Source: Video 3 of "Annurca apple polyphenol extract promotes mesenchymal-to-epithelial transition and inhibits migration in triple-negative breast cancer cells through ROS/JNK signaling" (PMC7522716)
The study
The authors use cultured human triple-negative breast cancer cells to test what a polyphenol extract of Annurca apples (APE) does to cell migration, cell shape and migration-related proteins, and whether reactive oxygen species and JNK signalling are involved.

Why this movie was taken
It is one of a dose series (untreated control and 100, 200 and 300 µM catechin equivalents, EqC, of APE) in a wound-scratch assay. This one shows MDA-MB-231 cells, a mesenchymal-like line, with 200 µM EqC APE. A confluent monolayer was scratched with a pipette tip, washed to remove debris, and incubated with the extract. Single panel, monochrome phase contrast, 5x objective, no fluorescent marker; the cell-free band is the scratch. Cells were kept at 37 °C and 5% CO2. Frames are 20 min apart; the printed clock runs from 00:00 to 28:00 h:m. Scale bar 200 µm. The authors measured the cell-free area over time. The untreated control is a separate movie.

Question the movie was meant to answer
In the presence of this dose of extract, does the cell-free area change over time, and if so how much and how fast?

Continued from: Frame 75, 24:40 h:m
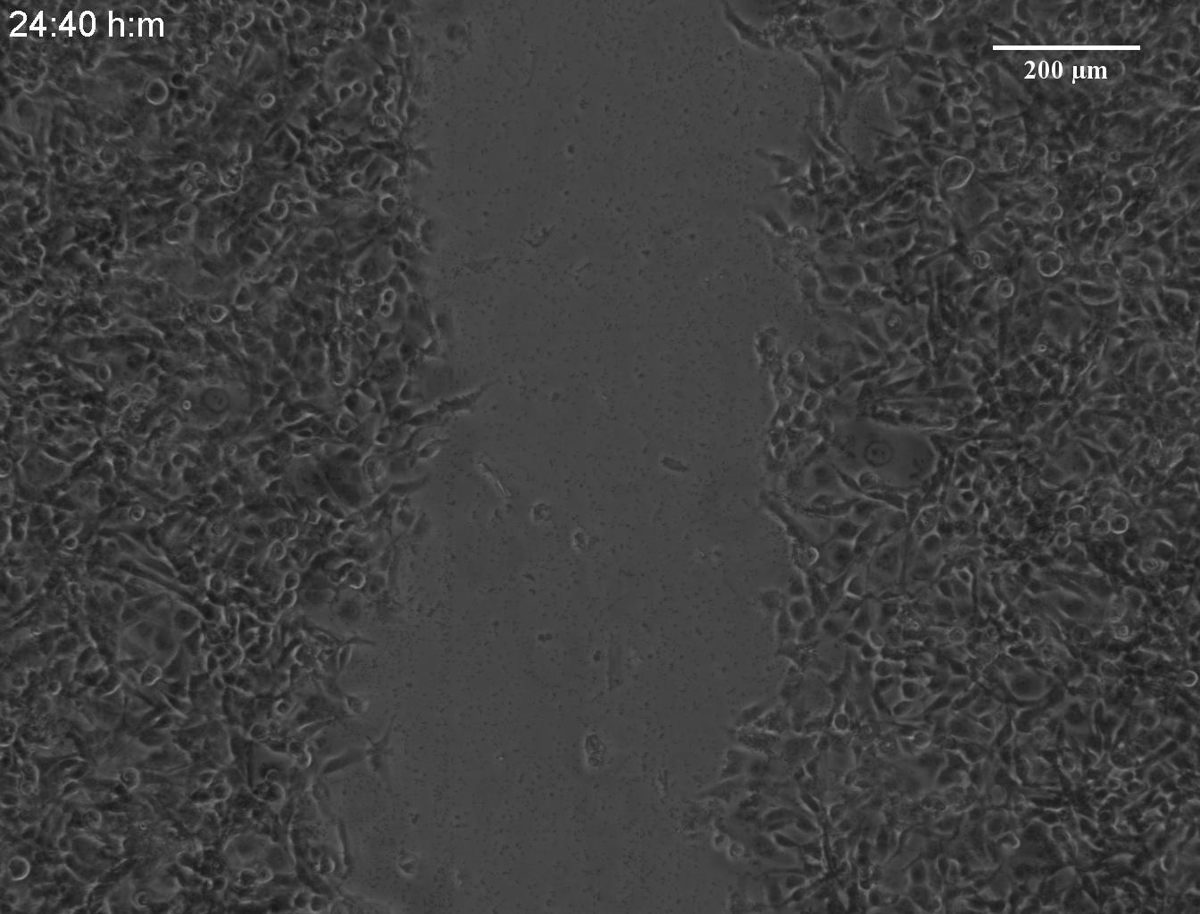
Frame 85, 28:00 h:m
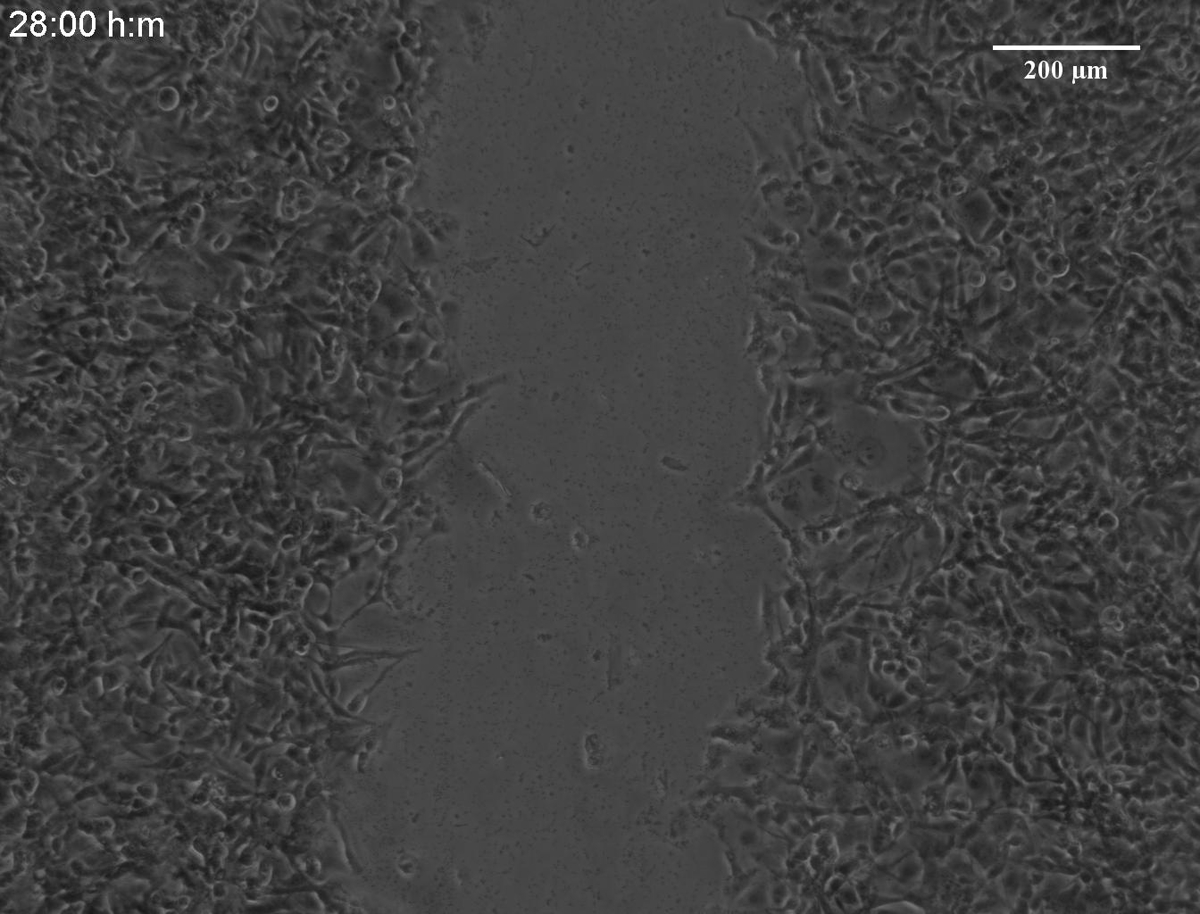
Both fronts are still migrating under 200 µM EqC when recording ends. The gap is now roughly 0.34–0.5 mm, down from about 1 mm: just over half filled, averaging about 10 µm/h per side but only about 5–6 µm/h in these last hours. In the separate untreated movie, two fronts starting 0.55 mm apart have almost completely met by this time, so the treated sheets stop short of closure partly because their gap was wider and partly because they slowed.

On the right-hand middle, a cell becomes a pointed leader by about 26:20 and reaches some 45 µm outward, trailing a taut strand. Behind it, the giant thin cell persists, its nucleus still visible, so coverage there relies partly on spreading. The upper-right leader's tip stays stalled while cells below it advance.

On the lower left, slender cells extend up to about 60 µm. The long-rounded drop-shaped cell broadens at about 25:20 and sends a long process outward from 26:00, so it was never lost. Below it, the star-shaped leader rounds into a sphere by 26:40 and is two small cells at 28:00, most simply a mitosis at the very front. The sheet just above draws back into strands around smooth, pale areas, either very thin lamellae or substrate uncovered by retraction, so contraction still cancels some of the gain.

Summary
Edge cells of this mesenchymal-like line migrate into bare substrate by reaching forward, probably through actin-driven protrusion and integrin adhesion, while neighbours follow in a loose front. At 00:00 the margins are compact. By 02:00 edge cells elongate into the gap, and cells deep in the sheets also lose polygonal packing; untreated sheets loosen too, by 05:20. Until about 10:40 both fronts advance fastest, in local bursts: leaders extend and stall, and followers fill recesses. Cells repeatedly round up. Many become pairs that flatten again, including the upper right leader (09:00–10:40), so division adds cells even at the front, while others stay round for hours. From about 12:00 retraction cancels more of the gain: the lower-left chain breaks at about 13:00, and the right margin recedes locally by 16:40. Later advance relies on strands bridging recesses, followers occupying them by 24:40, and very thin cells covering substrate. Protrusion continues at 28:00, but the sheets have not met. No molecule is labelled, so ROS and JNK activity are not visible.

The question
Yes. With 200 µM EqC the cell-free area shrinks throughout, but the wound stays open. Mean width falls from 0.98 mm (00:00) to 0.78 mm (05:20), 0.65 mm (10:40), 0.56 mm (16:40) and 0.43 mm (28:00). About 56% of the area is filled, at about 10 µm/h per side on average. Closure slows from roughly 18–19 µm/h per side in the first five hours to about 5–6 after 16:40. In the untreated movie the gap starts narrower (0.55 mm), closes steadily at about 10–13 µm/h per side until 20:00 and is nearly gone at 28:00; the 100 µM gap (0.78 mm) also nearly closes, while 300 µM stays about half open. So 200 µM does not suppress the initial advance; the difference is that treated fronts fail to sustain it. That fits inhibition developing over hours, but each condition is one field with a different starting width and packing, so the comparison is suggestive only. Division contributes an unknown share.

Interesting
First, giant, thinly spread cells cover substrate near the right-hand front. Such cells are already in the sheet at 00:00 and in the untreated culture, so the extract did not create them; one apparently persists to 28:00 and widens from roughly 60 to over 100 µm. They could be polyploid cells that cover area cheaply but migrate poorly. Large size is fairly certain, polyploidy only probable. DNA staining with membrane labelling would test this.

Second, some cells stay round for hours: the lower-left pair for about three before re-spreading near 10:00, a front cell from 13:00 that grows a process at 17:40 but re-extends only after 25:00, and an interior cell from about 12:20 that splits at 20:40. This could mean weakened adhesion or mitotic delay. Some spheres in the untreated sheet also last many hours, so an extract effect is not shown. Prolonged rounding is clear, its cause uncertain. Histone and paxillin reporters with a death dye would separate these.

Third, the right-hand front advances by bridging recesses, with strands by 20:00 and filling by 24:40. Tension between anchored leaders might hold these strands. Bridging is fairly certain, tension a guess. Laser-cutting a strand or inhibiting myosin would test it.

